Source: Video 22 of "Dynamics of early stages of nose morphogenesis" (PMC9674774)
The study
The author films living chicken embryos by time-lapse microscopy to ask where the nasal territory comes from and how tissue movements and forces relate to the formation of the nose, eyes and mouth.

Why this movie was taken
It gives a frontal view of the early head. Imaging is in ordinary white light, with no staining or fluorescence, so grey levels report tissue contrast only, not a marker. No treatment is mentioned. It is a single panel; scale bar 250 µm. Labels in the last frame point to the notopore (the paper's name for the anterior opening at the apex of the neural tube), the optic capsule and the nasal territory. The exact stage, magnification, frame interval and duration are not known; the early embryos in this paper were generally filmed out of the egg in a flat Petri dish.

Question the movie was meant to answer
How do the shape and position of the notopore, optic capsules and nasal territory change over time, seen from the front?

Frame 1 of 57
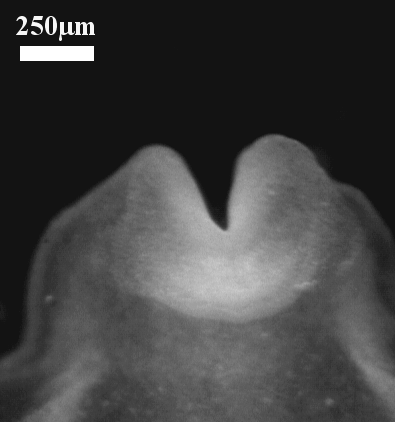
The anterior neural plate of this chick embryo is folding into a tube but is still wide open at the front. A pseudostratified neuroepithelium that will form forebrain and eyes makes up the two folds, and surface ectoderm continues from their crests onto the flanks. In other work, chick folds rise as cells wedge at hinge points, actomyosin narrows their apices and the flanking ectoderm pushes medially. The crests then meet and fuse, and the last anterior opening is the neuropore, here called the notopore. The eye fields bulge sideways as optic vesicles, while olfactory placode precursors lie in the ectoderm bordering the anterior folds. The movie asks how closure of the opening, outgrowth of the optic capsules and placement of the nasal territory are linked.

At this moment the folds are elevated but unfused: their rounded crests stand roughly 400 µm apart around a V-shaped groove about 300 µm deep, with a sharp midline floor consistent with a median hinge. Tissue scatters most light in a crescent beneath the groove, probably the thick ventral forebrain wall. The folds are slightly unequal, perhaps from tilt. No distinct optic capsule or nasal territory is recognisable yet; the broad lateral shoulders could be ectoderm over future eye tissue, but that is a guess.

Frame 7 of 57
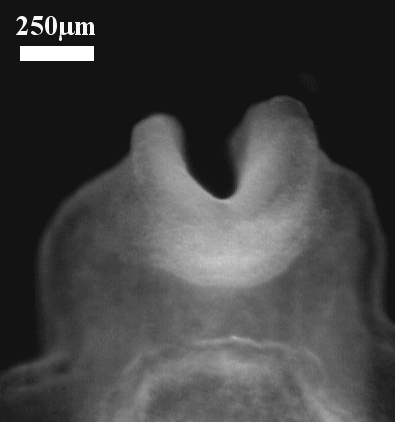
The neural folds are standing up as two distinct pillars, but they are not yet closing the opening. Their outer faces have steepened, and a notch now separates each fold from its flank. The crests remain about 400 µm apart, and the groove is still roughly 300 µm deep, but its floor has opened from a V into a U. The sharp midline bend is relaxing, perhaps as bending spreads across the floor and into the walls; a changing view of the opening could also contribute. A dim ledge gradually appears on one fold's inner face, probably a deeper part of the fold leaning inward.

The denser crescent narrows while moving up with the groove by about 100 µm, and the flanks become steeper. This suggests the whole head is lifting or tilting as neural tissue gathers medially. An arched rim emerges below from about frame 5, possibly a head-fold or foregut margin. The shoulders now look separate from the neural tissue, which weakens the earlier guess that they cover future eye.

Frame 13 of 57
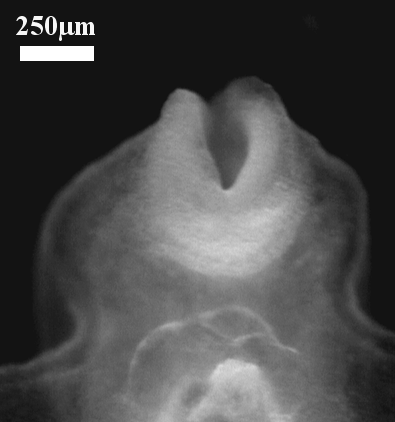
The neural folds are now converging on the midline, turning the open groove into a narrow teardrop notopore. Crest spacing falls steadily from about 400 to 240 µm, while the floor rises only slightly, so the walls are swinging inward rather than the groove filling from below. The dim inner ledge spreads across the gap and reaches the opposite fold in this view by about frame 12. This supports its being deeper fold tissue; the folds have probably come together behind the front opening, although overlap in projection could look the same and fusion is not resolved.

The floor has sharpened back into a V, which weakens my earlier idea that the midline hinge was relaxing. The flanks shift medially with the fold bases, and the outer notches soften, consistent with surface ectoderm pushing inward or being pulled by the folds. The head base also narrows into a waist, probably as head folding undercuts it. Thin arched membranes and a dense mass rise below, possibly foregut or heart-forming tissue.

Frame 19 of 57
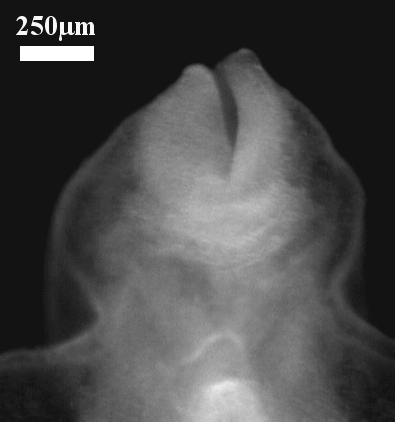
The neural folds are coming together from the floor upward, reducing the notopore to an oblique slit. Its widest part shrinks steadily from about 135 to 45 µm and crest spacing falls from about 240 to 160 µm. From about frame 16 the ventral end of the opening narrows and pales, and by frame 19 it is a fine seam with the dark gap only above it. The opposing walls are probably touching or overlapping there; fusion cannot be resolved. Closure is asymmetric: one wall stays nearly straight while the other loses its bow.

Both crests extend about 80–95 µm forward while the seam's base rises far less, so the folds lengthen as they converge. The flanks steepen into a cone and the outer notches smooth away, which fits surface ectoderm following the folds, pushing or pulled. The waist narrows further. The arched membranes I described as rising now shrink and recede, probably as the head lifts away from foregut or heart tissue, although tilt could contribute. No distinct optic capsule is recognisable yet.

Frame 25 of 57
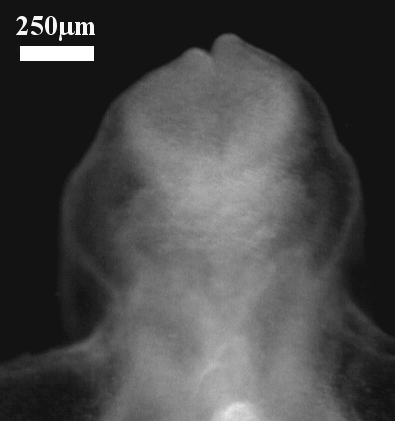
The neural folds have now met along nearly the whole visible notopore, turning the open slit into a roof with only a small notch between its crests. The remaining gap thins from about 45 µm to a hairline by frame 22. It then fades upward toward the crests, leaving a short cleft at frames 23–24. This order suggests zippering from the ventral end, but blurring of the seam cannot tell fusion and epithelial remodelling from tight apposition or overlap. The crests still differ by about 50 µm in height, so the asymmetry persists.

The neural tissue behind the crests broadens steadily through the whole interval, by roughly 95 µm (about 490 to 580 µm), and the widening starts while the slit is still open. Sealing therefore cannot have triggered it, although the head's shoulders do not widen with it. The cone-shaped front rounds into a dome, and a paler rim forms around a darker centre, possibly forebrain walls around a lumen. Rounding of the folds as they swing together, early optic outgrowth or tilt could all contribute, and no optic capsule is distinct yet. The waist narrows further. The arched membrane briefly enlarges around frames 20–22 before shrinking, so its earlier recession is weak evidence for steady head lifting.

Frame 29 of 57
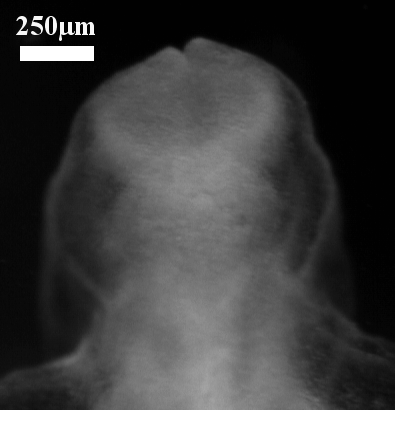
The forebrain front goes on spreading sideways beneath the ectoderm, a continuation of the broadening that began before the folds met rather than a new event. The pale neural outline widens from roughly 580 to 620 µm, somewhat more slowly than before, while the broad shoulders stay about the same width, so uniform enlargement of the view cannot explain it. The dome also flattens. The lateral walls may be evaginating as optic vesicles, but the absence of any acceleration after contact gives no support to pressure in a newly enclosed lumen as the driver; a forward tilt could also shorten and broaden this view. Neither side has a constricted, distinct optic capsule yet.

The head meanwhile starts to shift to one side, slowly at first and then faster from about frame 27. The crests move about 100 µm and the stem roughly half as far, so the whole embryo drifts or settles while the free head also bends or turns.

The notopore remains as a shallow notch rather than reopening. Its crests become more even, their height difference falling from about 50 to 35 µm, as the folds level or the head turns. A darker midline patch beneath becomes clearer, supporting a lumen, though the walls themselves are not resolved. The dense mass below leaves the field, so its loss says nothing about heart or foregut.

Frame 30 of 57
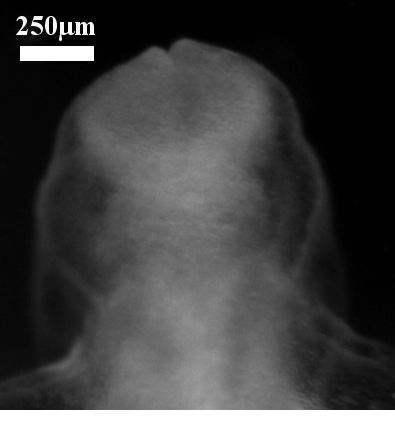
The head keeps swinging to the same side, continuing the movement of the last few frames rather than changing shape, so this interval adds little to closure or optic outgrowth. The fold crests move about 50 µm, the broad shoulders about 30–35 µm and the stem about 25 µm. The embryo is therefore shifting as a whole, and the gradient suggests that the free, undercut head also bends or turns on its narrow waist. Uneven tissue tension, embryo settling or movement in the dish could each cause it, and the movie cannot separate them.

The notopore stays a shallow notch and does not reopen, so the apposed folds withstand the movement. The pale neural outline measures about 630 µm, little changed, neither clearly extending nor reversing the earlier spreading. The darker midline patch stays beneath the tissue just beside the notch, as a deeper lumen might, but its depth cannot be told from this view. Turning of the head makes the small remaining difference in crest height a poor measure of true asymmetry.

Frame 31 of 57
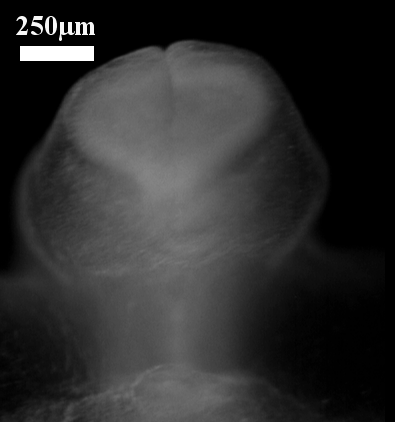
The embryo most likely did not change this much in one interval; the recording appears to resume with a new orientation, focus or time point, perhaps even another embryo. The whole head outline, its base and the tissue below all change at once, so widths should not be compared across this break.

What the new view does show is a forebrain with two rounded lateral lobes, together about 700 µm wide, tapering ventrally to a blunt point. This paired form fits optic vesicles bulging from the forebrain, although no constriction yet marks off a capsule. Surface ectoderm envelops it, with darker, weakly scattering flanks between, probably fluid and loose mesenchyme. A fine midline line runs about 250 µm ventrally from the shallow notch, consistent with apposed folds along the narrowed notopore. It weakens my reading of the dark midline patch as a lumen, which may have been this seam out of focus. The head's rounded lower margin now overhangs a narrower stalk, supporting head-fold undercutting.

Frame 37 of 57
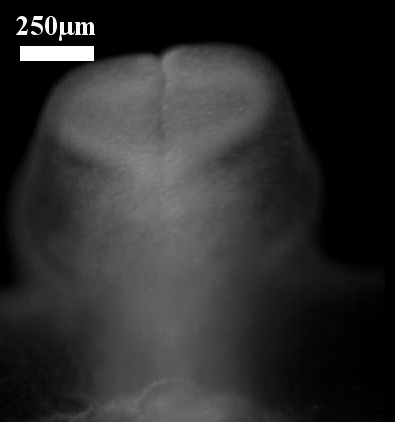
The forebrain's two lobes continue to spread sideways, which supports optic vesicle outgrowth. Their combined width rises gradually from about 680 to 730 µm while the head's broadest level changes little, so this is not uniform enlargement. In the field most of the movement is at one side, where the lobe nearly fills the overlying ectoderm and the head's sloping shoulder becomes rounder and squarer. The midline furrow, however, moves about 35 µm toward that same side, and measured from it both lobes gain a similar 25 µm or so. The outgrowth is therefore close to symmetric, on a head that is also swinging or turning on its stem. The lobes' lower margins flatten, and darker recesses become more distinct beneath them, perhaps the first marking-off of the optic capsules. Wall growth and lumen pressure could drive this, with the ectoderm stretching over it, but a slight tilt could contribute to the flattening.

The notopore neither gapes nor disappears. Its line can be followed for roughly 330 µm, against 250 µm before, lengthening by about frame 35 and sharpening as surface texture comes into focus. This is therefore probably a persisting furrow between apposed folds rather than reopening, and its persistence argues against fully remodelled, seamless closure. The nasal territory remains unmarked.

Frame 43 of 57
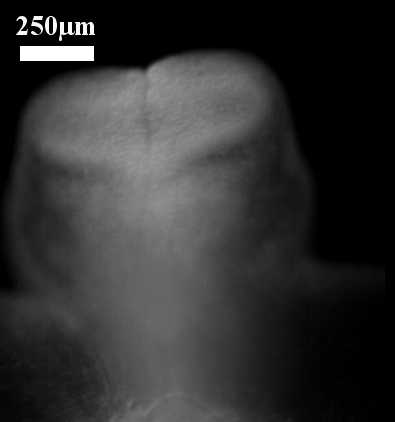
The optic lobes continue to widen, more slowly, and their undersides become better defined, making this the clearest sign so far of optic capsules forming. The combined neural lobes widen gradually from about 730 to 775 µm, while the broadest part of the head does not widen. The gain is not shared equally about the midline. The notopore furrow moves about 55 µm toward one side, the lobe on that side gains little relative to it, and the opposite lobe gains about 40 µm. The shoulder follows by only about 30 µm and the stem hardly moves, so the head is probably swinging or turning on its stem, and such rotation could make the lobes look unequal without unequal growth.

The lower margin of one lobe changes from a slope toward the midline into a nearly level shelf above its dark recess, while the other keeps a gentler slope, probably as the vesicles overhang looser tissue. The recesses do not darken further. The midline notch sinks by about 50 µm, whereas the lobes themselves shorten dorsoventrally by less than 10%, which suggests some forward tilting or flexure of the head. The notopore furrow looks shorter ventrally, by roughly 60 µm; foreshortening and focus could explain this, so it does not establish fusion. The nasal territory still cannot be delimited.

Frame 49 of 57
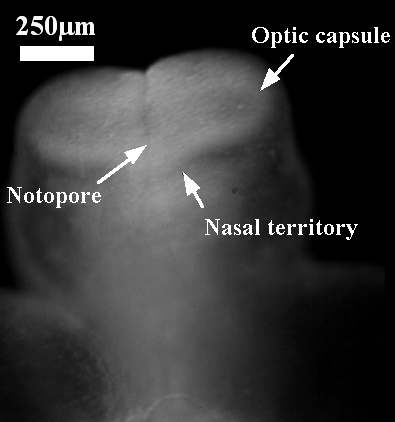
The optic vesicles barely change further beneath the ectoderm, and what change there is falls in frames 43–45; the stillness afterwards is a held image for labelling, so it does not show that morphogenesis has stopped. One side's outer edge moves only about 10 µm laterally, while the other lobe's lower margin curves slightly more distinctly into the recess beneath it. This fits continued evagination, but it is small enough for slight tilt or focus to explain.

The author's labels support reading the lobes as optic capsules and the midline furrow as the notopore. They place the nasal territory about 155 µm from the point marked as the notopore, near the furrow's ventral end, and at the medial end of the recess under the capsule. That agrees with chick marker maps in which olfactory placode cells lie on either side of the midline in ectoderm just outside the neural tissue [PMC4330794], but no thickened placode or boundary is visible here. The furrow's ventral end fades by a further 30–40 µm, perhaps through closer apposition or defocus; sealing remains unproven.

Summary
The chick forebrain closes as two neural folds swing together. It broadens beneath the surface ectoderm from before the folds have fully met, and its side walls are later seen bulging as optic vesicles. Neuroepithelial bending, ectodermal pushing and lumen pressure are known or proposed drivers elsewhere; none is measured here. Times are frame numbers because the interval is unknown.

- Frames 1–7: the folds stand about 400 µm apart and steepen without converging.
- Frames 7–19: crest spacing falls to about 240 µm by frame 13 and 160 µm by frame 19, narrowing the notopore to a slit.
- Frames 19–25: the walls meet from the ventral end toward the crests, leaving a notch; fusion is unresolved.
- Frames 19–30: the forebrain front broadens from about 490 to 580 µm by frame 25, then more slowly to about 630 µm, while the shoulders do not widen. The head shifts and bends to one side, mainly at frames 27–30.
- Frame 31: a break changes the view, perhaps even the embryo.
- Frames 31–45: two lobes widen from about 680 to 775 µm. The recesses beneath them become more distinct by frame 37, and one underside then levels into a shelf. Later frames are a held, labelled image.

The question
The movie answers partly. The notopore's change is clear: a broad V (frame 1) becomes a teardrop (13), an oblique slit (19), then an apical notch (25–29), and is later seen as a midline furrow (31–49). The optic capsules are reasonably clear late: paired lobes spread laterally and gain defined undersides (31–45), though head swing and tilt may contribute and the break prevents continuous measurement. The nasal territory is not answered as a time course. Its label at frame 49 places it about 155 µm from the labelled notopore, at the medial end of the recess under one capsule, but no boundary or placode can be followed backward.

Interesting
1. Forebrain broadening starts before fold contact is complete (frames 19–30). It begins while the slit is still open and does not speed up after the folds meet. Sealing and lumen pressure are therefore unlikely to start it; rounding of the converging folds or intrinsic wall growth fit better. Moderate confidence in the order, low in the cause, since tilt could contribute. The author's description of another movie reports faster eye-stalk extension around notopore closure, and other chick work ties brain expansion to pressure in the sealed tube [PMC7618324], so pressure may act later. Test: hold the notopore open or puncture the lumen, and track vesicle width in three dimensions.

2. A midline furrow persists after the folds meet (frames 31–49). Epithelial fusion and remodelling may lag behind contact. Moderate confidence that a furrow persists; low that the folds are unfused, and the break limits continuity. Test: section matched stages, stain for E- and N-cadherin and laminin, and inject dye into the lumen to detect leaks.

3. A recess sharpens under each lobe (frames 31–37), and the nasal label lies at the medial end of one (frame 49). Capsule outgrowth may bend or gather the ectoderm where olfactory precursors lie. Low confidence, because one label shows position, not cause. Test: label ectoderm cells with dye, stain for Dlx5 and Pax6, and block evagination on one side.

